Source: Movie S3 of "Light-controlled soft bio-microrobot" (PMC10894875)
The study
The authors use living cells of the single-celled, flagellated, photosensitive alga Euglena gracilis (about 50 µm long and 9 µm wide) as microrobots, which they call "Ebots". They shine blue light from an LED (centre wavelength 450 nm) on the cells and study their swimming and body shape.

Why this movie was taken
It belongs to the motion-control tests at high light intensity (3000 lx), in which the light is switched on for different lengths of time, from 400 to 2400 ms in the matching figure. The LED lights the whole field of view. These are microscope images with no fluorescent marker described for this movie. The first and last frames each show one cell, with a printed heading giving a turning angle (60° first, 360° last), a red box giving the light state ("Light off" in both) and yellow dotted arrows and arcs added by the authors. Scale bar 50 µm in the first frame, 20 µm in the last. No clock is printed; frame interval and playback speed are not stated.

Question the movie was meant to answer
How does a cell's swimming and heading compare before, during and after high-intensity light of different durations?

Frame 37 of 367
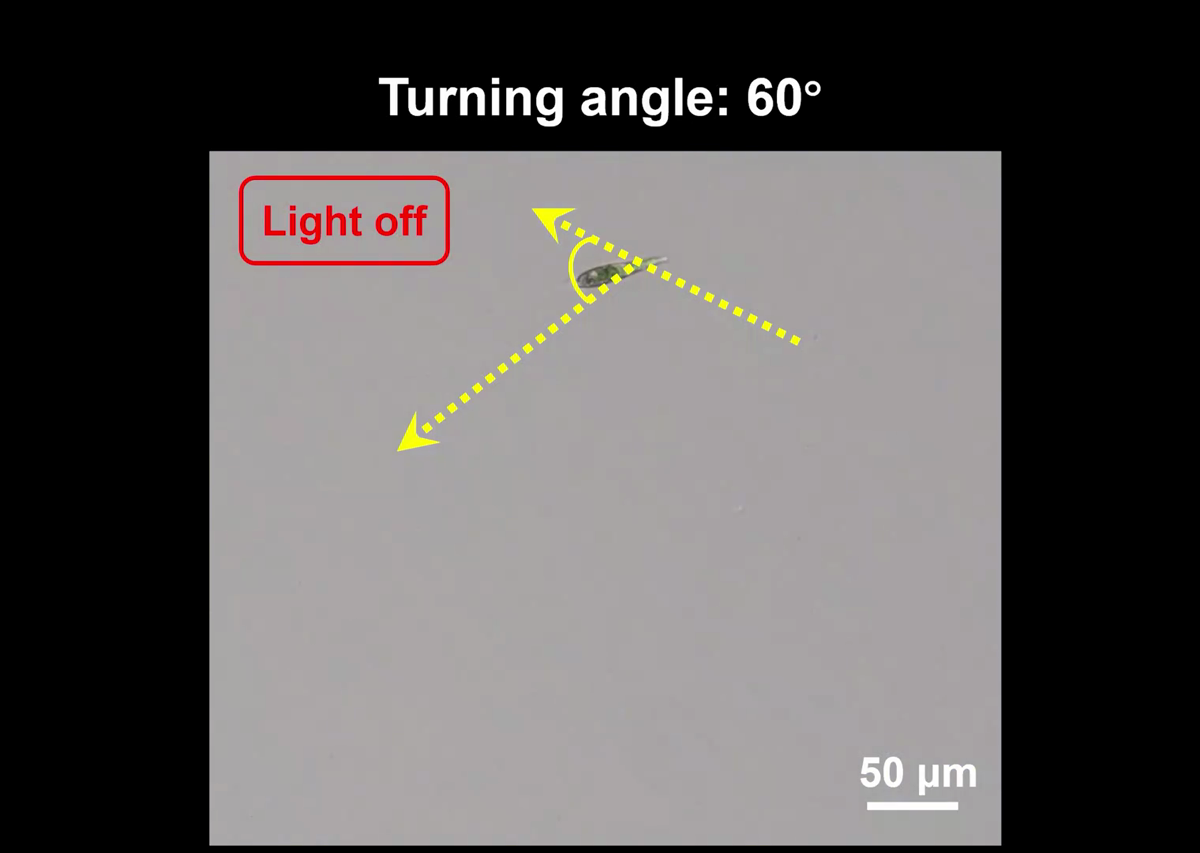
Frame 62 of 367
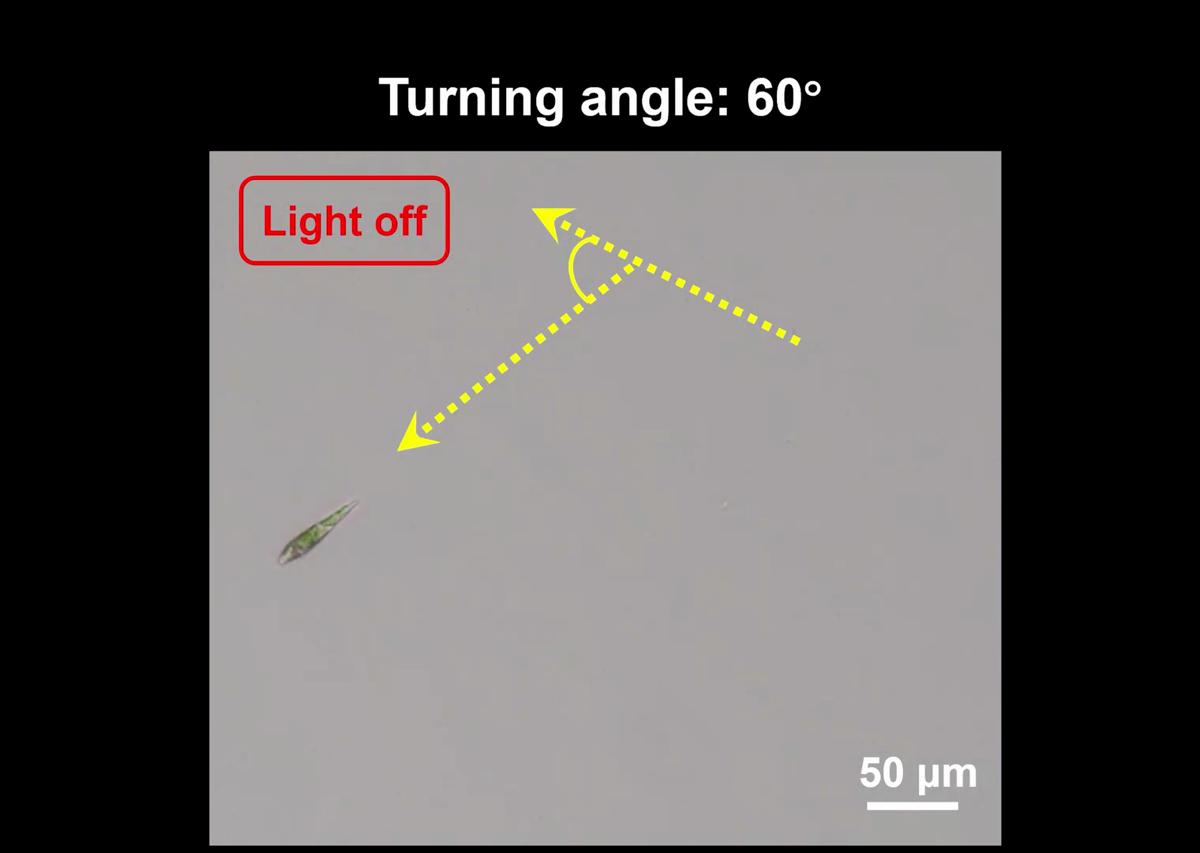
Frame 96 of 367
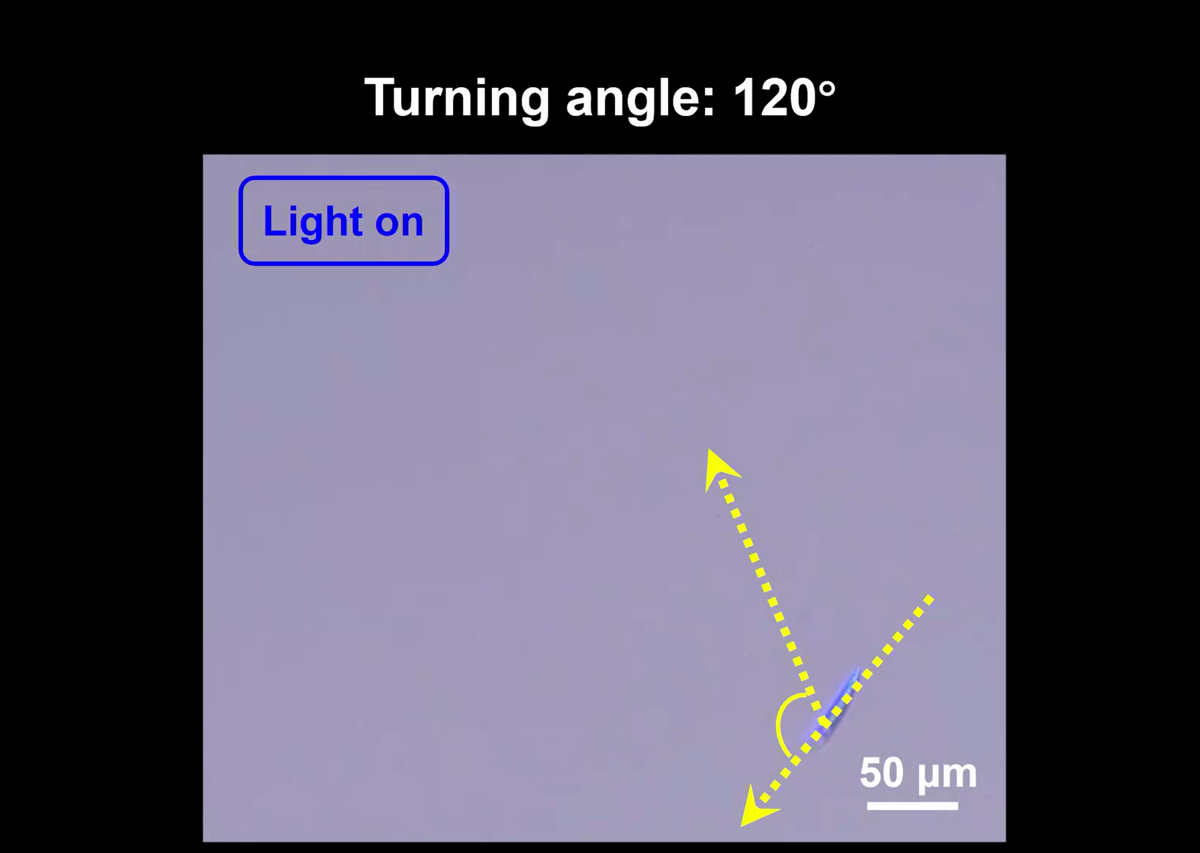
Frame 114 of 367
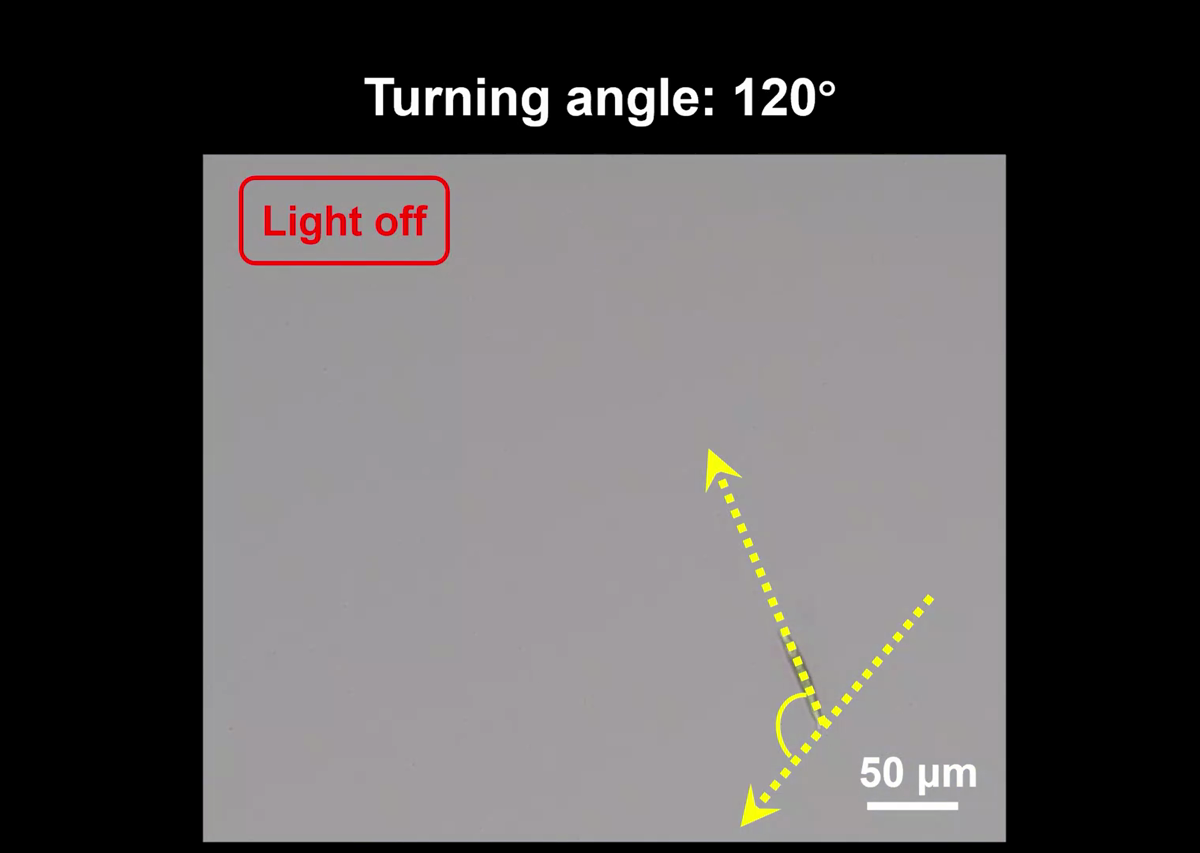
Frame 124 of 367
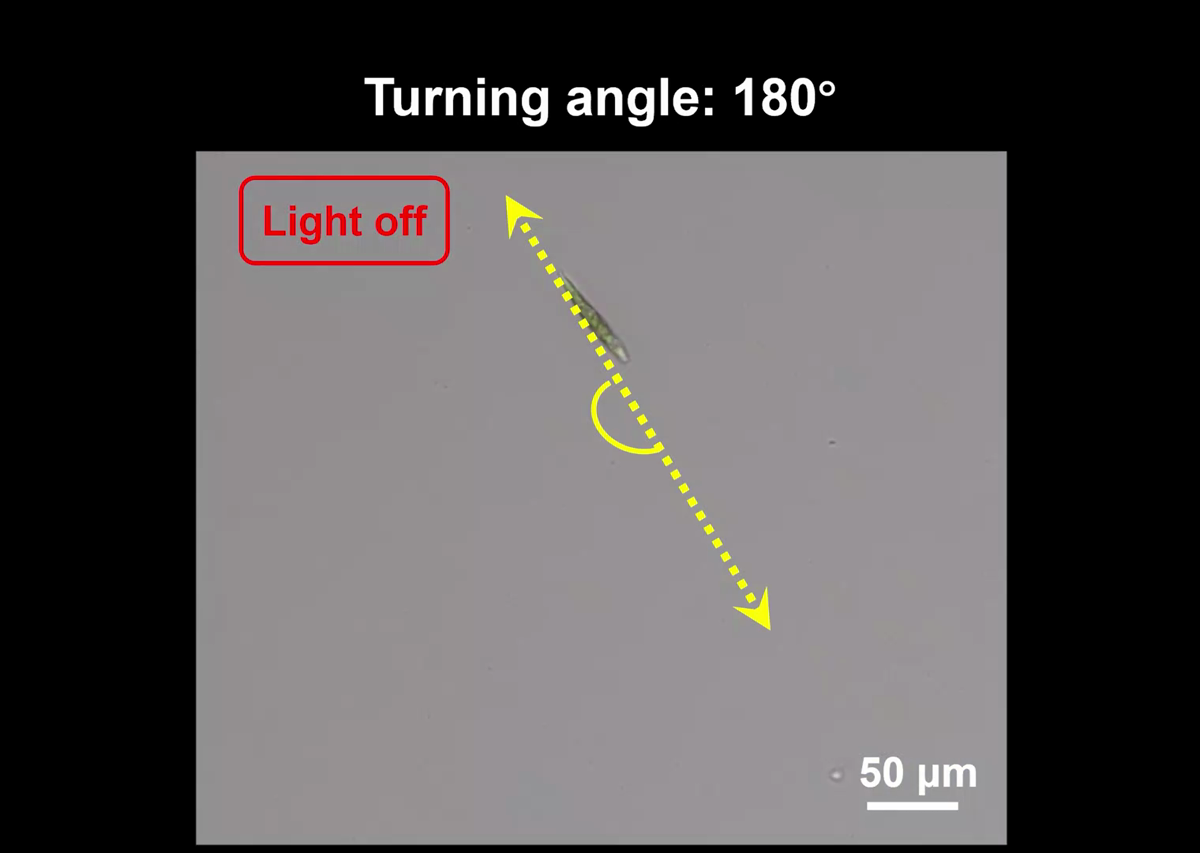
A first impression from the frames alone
Turn direction flips between trials: four counterclockwise pivots and two clockwise, each one-way while lit. Frames: following the blunt end, the 60°, 180°, 240° and 360° cells swing counterclockwise and the 120° and 300° cells swing clockwise. Each keeps one sense while lit; only the 240° cell partly reverses, at light-off. Established: Euglena is chiral, rolls as it swims, and its step-up turn goes toward a fixed side of the body. Inference: if rolling is reduced when the turning beat starts, the screen direction records the roll phase, or which side faced the camera, at that moment. Pulse length could then set how far a cell turns but not which way, so whole-field light alone would give an unsigned turn. The mixed senses also argue against circling of one fixed handedness along a single wall. Six trials cannot establish a ratio.

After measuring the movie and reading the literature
Light pulses turn Euglena left or right
In six clips of swimming Euglena lit all over by strong blue light, four cells pivoted anticlockwise on screen and two clockwise; what decides the direction was not tested and cannot be told from this movie.

The test that the proposed cause needs, turn sense against roll phase, could not be run: the eyespot and roll are not resolved in these clips. Nor is there a usable test within one cell. What remains is an observation on six clips.

Euglena swims by pulling itself forward with one flagellum while rolling about its long axis. A sudden rise in blue light switches the beat and the cell swings sideways (established; PMC11588070). I tracked the leading end through every lit interval and checked it frame by frame. Four of six cells (60°, 180°, 240°, 360°) turn counterclockwise and two (120°, 300°) clockwise. The lit excursions are +139°, +255° and +227° against about -96° and -258°; the 60° track is noisy and rests on the images. The 240° cell swings back by roughly 40° after light-off. The 240° and 300° cells shorten on screen to about two thirds and one half, so these pivots are partly out of plane and their sense is a projection.

Seen, then: in these six clips a longer pulse does not come with a fixed sense. Untested: why. A single lateral lamp is a poor fit, since sense changes four times around the circle of starting headings. One shared wall is excluded as sole cause, but different walls, cells with their own sense, and mirrored clips are not.

The other movies do not repeat the mixture. The high-light pivot in S1 is counterclockwise, and so are all five polygonal or circular paths in S1 and S2. In the S4 maze one of four pulses to a single cell gives a clear lit pivot, counterclockwise; two bends come after light-off and one is a small clockwise drift by a wall. The clear cases lean counterclockwise, 11 to 2, which random roll phase alone would not predict; but these are selected clips, of two light levels, counted after the fact.

The source paper partly covers this. It says that in medium light the turn direction can differ, and Figure 2 contains both senses. For strong light it plots only the size of the turn; I found no remark on sense, but Figures S5 and S7 were read only as captions. On-site rotation under whole-field blue light is long known (PMC5325543).

So this is a small gap: an unsigned angle is plotted where the movie shows both signs. Existing beat-switch models would lead one to expect it. Lit frame counts (18 for '360°', 22 for '240°') do not follow the stated pulse lengths, so timing should not be read from this movie.

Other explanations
These can act together, so the figures need not sum to 100%.
1. Each cell has its own fixed sense (15%). Not excluded: the six clips may be six cells, and S4 gives one clear pivot only.
2. Chamber side or distance to a wall (30%). No wall or height is visible; the mixed senses rule out only all cells circling on one same wall. The CCW lean in S1-S4 favours some such bias.
3. Oblique LED, cells turning away from one side (5-10%). Initial heading and sense: 112 CW, 155 CCW, 182 CCW, 230 CW, 293 CCW, 337 CCW: four sign changes round the circle where one source predicts two; final headings differ. Assumes one camera orientation.
4. Mirrored or rotated clips (10%). Overlays and scale bars were added later and give no test. Fig. 2f draws all six angles CCW from one horizontal line; whether those are the same clips is unknown.
5. Head-tail misreading (under 5%). Swim direction before and after each pulse fixes the ends.
6. Projection of a 3D tumble: real in 300° and 240°. In 300° the first swing of about 80° (frames 270-278) is CW at near full length, so the sense stands.

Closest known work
Nearest opened: PMC10894875 (source): same cells and light; states variable turn direction for medium-light polygons. Left as new: only that the same variation shows in 6 high-light pivots (4 to 2).
PMC11588070 (PNAS 2024, passages opened): same beat switch, body-fixed turning vector, rolling; recalls localized spinning above 3000 lx and polygons normal to the light. The passages read do not score screen sense after whole-field pulses.
PMC5325543 (PLoS One 2017, passages opened): whole-field blue pulses give on-site rotation ending with the light, called a decades-old common response; no CW/CCW scoring in the passages read.
Not opened: Tsang, Lam and Riedel-Kruse 2018 (Nat. Phys. 14, 1216), cited in PMC11588070 for polygons and spinning; not in the search results, so it may already report handedness.

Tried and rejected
Two trackers rejected (overlays and lit vignette captured). A first axis track had the 300° cell turning CCW; frame-by-frame viewing reversed this. S4 path bends were first taken as two CCW and two CW pulse turns of one cell; zooms show two bends after light-off and one beside a wall, so it is not a within-cell test. Roll phase from the eyespot was sought and not resolved. A single lateral light does not fit the heading order.

